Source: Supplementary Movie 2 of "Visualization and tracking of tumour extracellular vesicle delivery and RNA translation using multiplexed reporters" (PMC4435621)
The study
The authors build fluorescent and bioluminescent reporters to label extracellular vesicles (small membrane-bound particles released by cells) and their RNA cargo, and use them to follow vesicles in culture and in living mice.

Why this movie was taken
It tests whether vesicles can be imaged inside a live tumour. EL4 mouse thymoma cells stably expressing PalmGFP were implanted in a dorsal skinfold chamber on a C57BL/6 mouse and filmed 9 days later, under anaesthesia, by multiphoton intravital microscopy. PalmGFP (green) is GFP carrying a palmitoylation signal, designed to label the tumour cells' membranes and vesicles derived from them; host cells carry no label. This field is in the core of the tumour parenchyma. Single panel; each frame is a maximum intensity projection of 11 optical sections 4 µm apart (40 µm in total). The printed clock (min:s) runs from 00:00 to 30:00. Scale bar 50 µm.

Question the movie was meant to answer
What PalmGFP-labelled structures can be seen in the tumour core, how abundant are they, where are they relative to the cells, and how do they behave over time?

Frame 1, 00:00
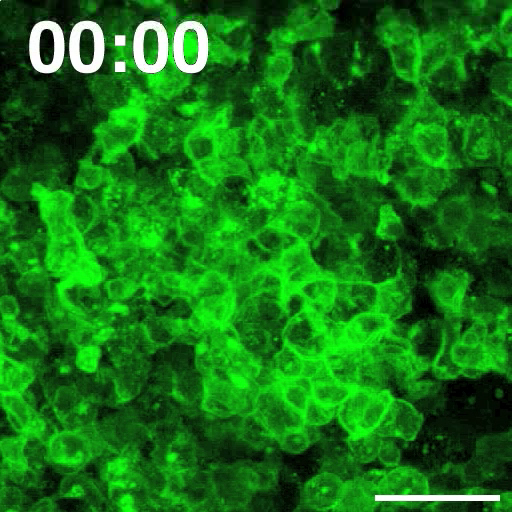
EL4 thymoma cells, a T-lymphoma line, have grown for nine days into a dense mass in the mouse's skin, among unlabelled host vessels, stroma and immune cells. Palmitoylation anchors PalmGFP to the inner leaflet of their membranes, so both the plasma membrane and vesicles derived from tumour membranes should carry it. Tumour cells in general shed vesicles by budding from the surface or by releasing exosomes from multivesicular endosomes; neighbours can then take them up. The movie asks whether such particles can be seen in living tissue, and whether they stay put or travel.

At the start, the core is crowded with rounded to polygonal cells, mostly about 12–18 µm across, whose labelled rims enclose dimmer interiors, as expected for a membrane reporter. Brightness varies between cells, probably from expression level and depth. A few are intensely labelled and elongated, suggesting deformation or migration. Many puncta lie between the cells and in darker gaps, and dense granular patches occupy the centre. The gaps could hold host cells, vessels, matrix or weakly labelled tumour cells. The puncta are candidate vesicles, but endosomes inside cells, membrane protrusions and fragments of dying cells could look alike, especially with 40 µm of depth projected together. One frame cannot show release or movement.

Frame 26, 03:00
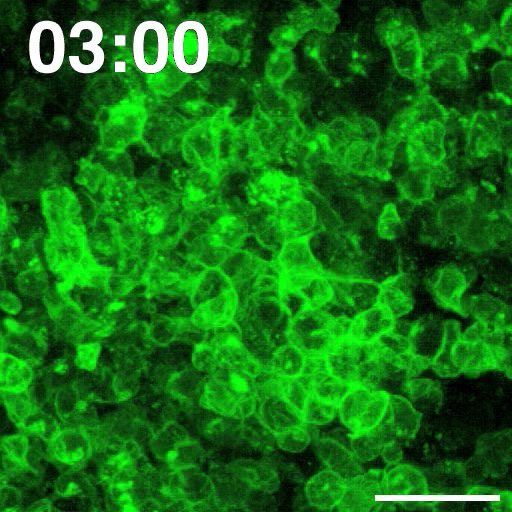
The tumour cells are remodelling their surfaces within minutes while most keep their places in the packed core. The intensely labelled cell on the upper-left side draws in its lower extension, mostly by about 02:00, and becomes more compact, yet keeps a thin process on its other flank. The smaller cell just below it goes from a smooth rim to a ruffled, spiky one. The long, bright neighbour loses its narrow tip and ends up blunt. Such rapid changes probably reflect actin assembly and myosin contraction in the cortex, as in other motile lymphoid cells; none of these cells clearly migrates away.

Beside a dark gap below the compact cell, a labelled cup about 9 µm tall thickens into beads from about 02:00 and is a broken row of puncta by 03:00. It could be a membrane fragment vesiculating, or puncta lining a thin layer of cytoplasm that is leaving the imaged depth. In another dark gap, one tiny punctum hovers within about 2 µm and is lost after about 02:30, while puncta strung along a cell process beside it stay put. The central granular patches also stay in place, so most puncta are probably held rather than flowing. Release or uptake cannot be identified.

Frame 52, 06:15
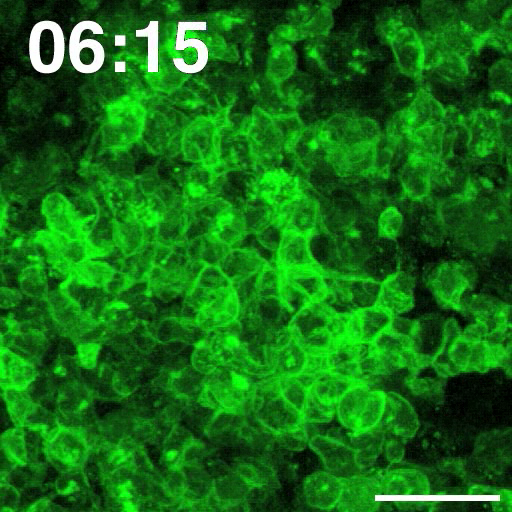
The tumour cells keep reshaping where they sit, and the long, intensely labelled cell now changes most. Its upper part stays a smooth-sided column until about 04:15, then puts out spikes along its inner flank, and the whole becomes a broader, lobed body with a rounded upper end. This is probably actin-driven protrusion with local cortical contraction, although an overlapping cell within the projected depth could add some of the lobes. Its upper neighbour rounds up and its remaining flank process dims. The ruffled cell between them fades to a small knob on the strand that already tied it to that upper neighbour, either retracting or leaving the imaged depth. The long process bridging two cells right of centre persists, so not all protrusions are short-lived.

Of the beads left by the broken cup beside the dark gap, all but the uppermost fade by about 05:00. That one holds its position to within about 1 µm until 06:15, and the central granular patches also remain. This supports confinement over minutes, but cannot distinguish a trapped vesicle from an endosome or protrusion tip.

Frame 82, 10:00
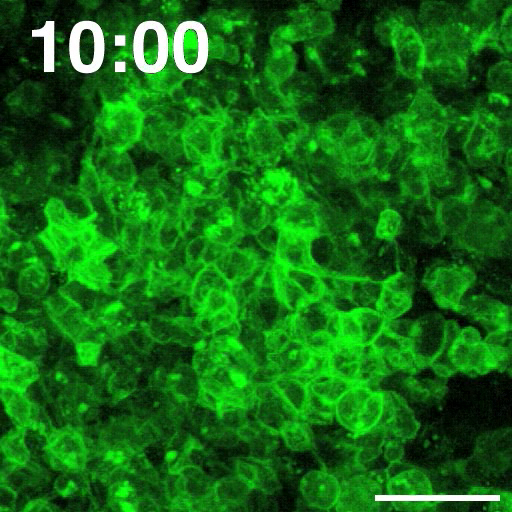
The tumour cells go on reshaping in place, and the intensely labelled cell on the left now spreads in several directions rather than along one axis. Its lobed body becomes angular and star-like, with pointed corners on both flanks, and the spike on its inner side lasts throughout. Because the corners last for minutes while the cell stays put, they are probably actin-supported protrusions probing or gripping neighbours.

The strand below the rounded cell does not disappear: the knob at its end brightens and broadens into a spindle from about 08:15. Beside it, a dim dome-shaped neighbour that was already faintly visible gains a clear rim. The spindle fits a cell re-expanding, but both sharpen together, so a shift of this part of the tissue in depth explains them about as well.

The small punctum by this gap is still there, within about 1 µm of its earlier position after more than six minutes, as are the central granular patches and the long bridging process. Confinement therefore still fits better than free flow, but the puncta's identity remains open, and no release or uptake is identifiable.

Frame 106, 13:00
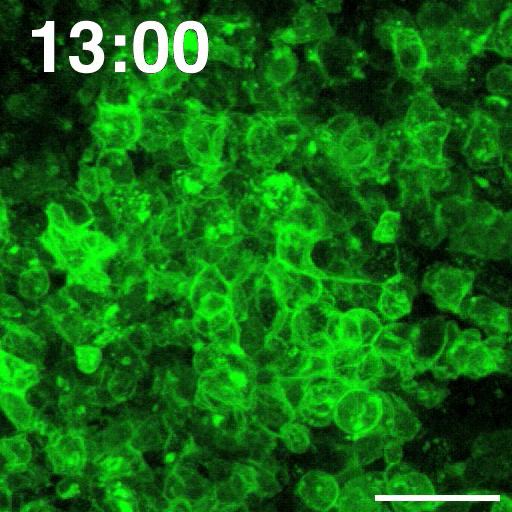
The tumour cells keep remodelling in place, and the cell at the end of the faint strand gains a clear body. Its swollen end becomes a lobed, rimmed form beside its rounder neighbour between about 11:00 and 13:00. This supports a cell re-expanding after retraction, although movement up or down within the tissue could still contribute. The rounded cell above it flattens along its upper edge and holds up pointed corners, as if pulling on attachments there. A small, bright cell below the star-like one, about 10 µm across, rounds its lower side into a dome but keeps a flat top, probably tightening its cortex where it is free while staying attached above.

Just inward from the lobed cell, a cluster of puncta shifts internally yet stays within roughly one cell's width. That fits endosomes inside a tumour cell, or labelled material taken up by an unlabelled host phagocyte, better than freely drifting vesicles; this projection cannot separate the two. The long bridging process also persists, and no release or uptake is identifiable.

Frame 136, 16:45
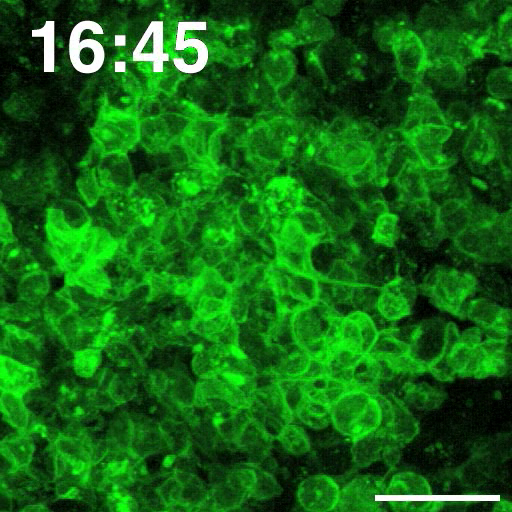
The tumour cells keep changing shape without leaving their places, and several now seem to be under tension against their neighbours. The cell with the flattened upper edge turns into a faceted polygon with one dominant upper corner, its edge now sloping. The lobed cell below it tapers to a pointed lower end beside its neighbour. A vase-shaped cell farther inward develops membrane folds that fan from a narrow base to a broad upper edge, probably through cortical contraction near that base, though overlapping cells could add folds. The star-like cell loses some of its sharp corners as its upper part broadens around a dim, rounded neighbour, so those contacts are not fixed.

The long bridging process stays continuous and about as strongly labelled as at 13:00, so it survives while the cells at its ends reshape. Above the small dome-shaped cell, a dense strand of puncta becomes clearer and reaches its flat top; it could be labelled debris or vesicles lodged between cells, or a neighbour's endosomes. The punctate cluster still rearranges within about one cell's width, supporting confinement without settling whether its contents are endosomes or engulfed material. No release or transfer is identifiable.

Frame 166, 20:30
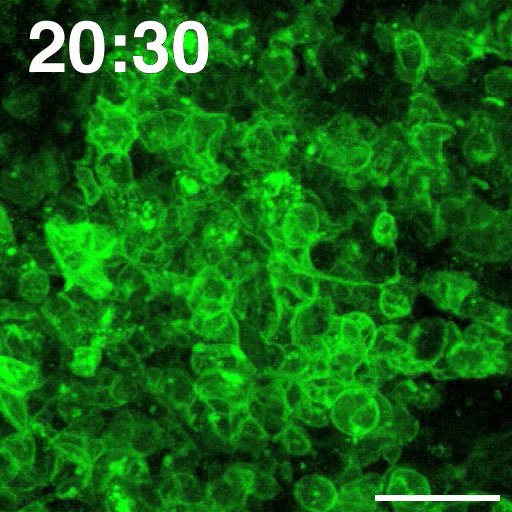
The tumour cells keep reworking their surfaces in place, and tension seems to be redistributing rather than simply building. The faceted cell's dominant corner becomes less prominent as short spikes form around much of its edge, probably many small actin-supported protrusions or attachment points. The lobed cell beneath it narrows to a pinched, concave-sided form. The star-like cell still has its upper cup at 18:45, but by 20:30 the outer horn has sunk and the cell is a flat-topped wedge. The dim neighbour in the cup grows faint, yet its rim can still be traced, so it is dimming or moving in depth rather than being engulfed.

The long bridging process remains continuous. Its far end meets a fine thread, about 10 µm long, from a small cell above that changes from boxy to oval; this thread can be traced from the start of the recording. The body at the near end of the long process thins into strands beside a round cell. These links are candidate membrane tethers, but cargo transfer is not visible. The punctate cluster stays confined, with no identifiable release.

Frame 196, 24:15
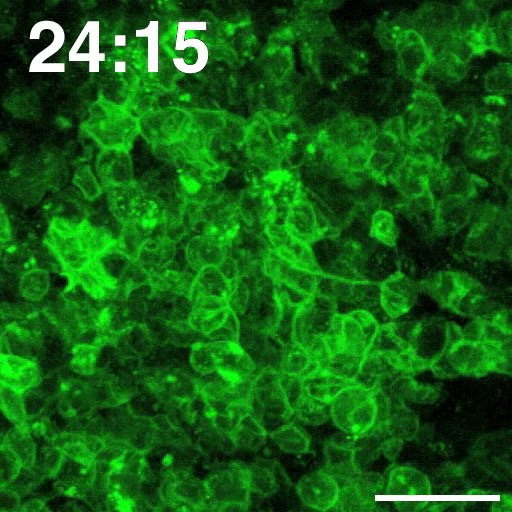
The tumour cells go on reshaping in place, while the thin links between them prove durable. The fine thread from the small oval cell can be followed to its junction with the long process throughout, dimmer in its upper half, so it neither retracts nor breaks. The long process also persists. The round cell at its far end becomes angular below the bright knob where the two links meet, perhaps because the contact pulls on its cortex.

The spiky cell regains a faceted outline, with scalloped edges between pointed corners and one corner meeting its neighbour, as expected if tension acts between attachment points. The pinched cell below shortens and fills out, while the star-like cell's wedge breaks into a ragged, ruffled margin, probably through renewed actin protrusion. The small, bright dome-shaped cell dims and becomes pitted beneath its strand of puncta; it could be dying or being taken apart by a neighbour, or sinking out of the imaged depth.

The punctate cluster now spreads through a rounded area about one cell wide, strengthening the case for material inside a cell, either endosomes or engulfed debris or vesicles. No release or transfer is identifiable.

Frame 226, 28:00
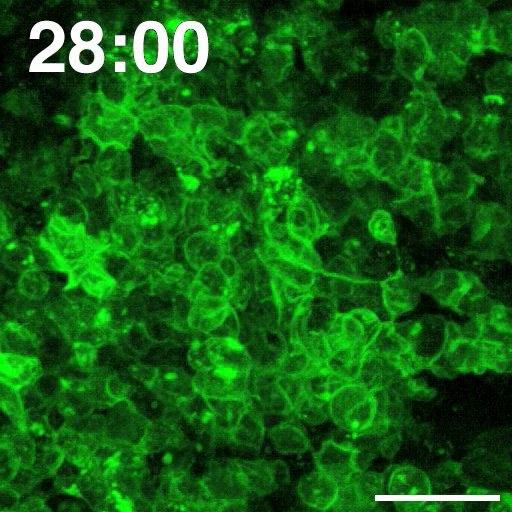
The tumour cells still reshape without leaving their places. The fine thread below the small oval cell still runs to the junction with the long bridging process, so this contact outlasts the shape changes of the cells it joins. The long process follows a more curved path, probably as the cells at its ends shift.

The dim, rounded rim against the star-like cell's upper end, never quite lost, becomes clearer from about 25:30, supporting a neighbour that moved in depth rather than being engulfed. The star-like cell meanwhile narrows and regains pointed corners. The faceted cell keeps its scalloped outline and its contact with its neighbour, while the formerly pinched cell below dims, perhaps by sinking out of the imaged depth.

The punctate cluster remains within one cell's width, and the central granular patches stay put. The small punctum by the dark gap also persists, now at the tip of a short neck rising from a compact bright body, so it is probably attached to that body rather than free. Confinement thus holds over most of the half hour, with no identifiable release or transfer.

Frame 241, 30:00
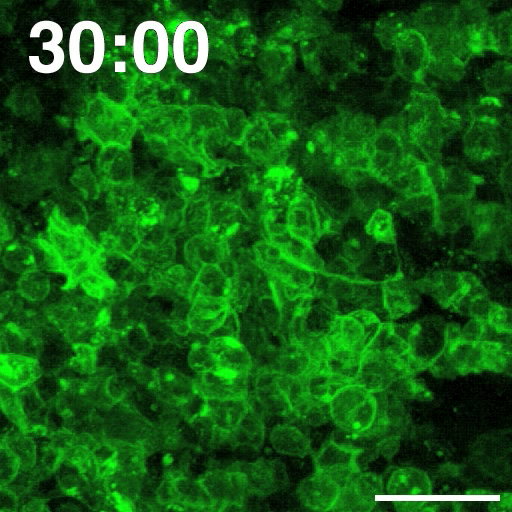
The tumour cells end the half hour as they began, active at their surfaces but settled in place. The faceted cell keeps its scalloped lower edge and its junction with its neighbour, while some outer corners become less distinct. That neighbour's lower extension broadens into a blunt foot between about 28:45 and 29:15, probably by local actin protrusion. The star-like cell's inner spikes merge into a ragged margin, and the small oval cell turns angular, still joined by its fine thread to the long bridging process. These links are therefore durable, though they show no cargo transfer.

The punctate cluster and central granular patches remain confined, and scattered puncta persist in darker gaps. Across the movie, PalmGFP reveals abundant particles within or between cells, the tracked ones staying local. This fits vesicles retained in tumour tissue, but endosomes, engulfed material and cell fragments remain possible; no release or uptake was resolved.

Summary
EL4 tumour cells in the core form a packed but restless tissue. PalmGFP, designed to mark their membranes, outlines the cell rims and also labels many puncta that could be vesicles, endosomes or debris. Most cells kept their places for 30 minutes while reshaping their surfaces, probably through actin assembly and cortical contraction. The most intensely labelled elongated cell was a column at 00:00, lobed and spiky by 06:15, cup-topped at 16:45 and ragged at 24:15–30:00. A neighbour rounded up by 06:15, then became faceted by 16:45, suggesting tension at its contacts. A long process joining cells right of centre, and a fine thread meeting it, both stayed continuous from 00:00 to 30:00. A labelled cup beside a dark gap broke into beads by 03:00, leaving one lasting punctum. Granular patches and a cell-sized punctate cluster rearranged internally but stayed local. Tissue shifting in depth probably explains some fading and sharpening, and no release, uptake or transfer was resolved.

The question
The movie answers this partly. PalmGFP shows cell outlines, thin processes and abundant puncta: roughly 300 spot-like features per frame, though some are membrane folds or crossings rather than particles. They lie in dense patches among the cells, in one cell-sized cluster, and scattered through darker gaps (00:00, 06:15, 16:45). In the companion recording of a core expressing soluble GFP, the label fills cell bodies and fine puncta are sparse, which fits most puncta here being membrane-borne, although the two recordings may not share display settings. The cluster and central patches remain local through 24:15 and 30:00, while their internal pattern changes. One punctum beside a gap stayed within about 2 µm from 03:30 to 30:00, ending on a short neck of a compact bright body; another, loose in a gap, was lost after about 02:30. This supports local retention for the structures that could be followed, but images 15 s apart would miss fast particles. Whether they are extracellular vesicles is not settled: a related palmitoylated reporter also marks intracellular vesicles in cultured cells (PMC7768372), protrusion tips, engulfed material and fragments fit too, and the 40 µm projection can place particles from different depths on the same cell.

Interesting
First, the long process, about 30 µm, and the thread that meets it could be membrane tethers carrying signals or cargo, or simply stretched adhesions. Nanotubes between immune cells in culture average about 30 µm and can break within minutes (PMC6222982); these lasted at least 30 minutes. Persistence is well supported; continuity between cell interiors is unknown. Thin-section 3D imaging, actin and tubulin labels, and photoactivated cargo in one cell would test this.

Second, the cell-sized punctate cluster could be a tumour cell's endosomes or a host phagocyte filled with tumour material. Confinement is fairly certain, cell identity is not. A host macrophage reporter, a lysosomal dye and phagocyte depletion would separate these.

Third, a cell in the lower right of the packed group has one drawn-out corner at 00:00 but is a smooth sphere about 20 µm wide by 16:45, with a membrane line crossing its interior from start to end. It could be rounding for mitosis, enclosing another cell, or overlapping one. Rounding is moderately certain; because the line is present from the outset, overlap or enclosure explains it more easily than a division furrow. A chromatin reporter with z-resolved, longer imaging would distinguish them.

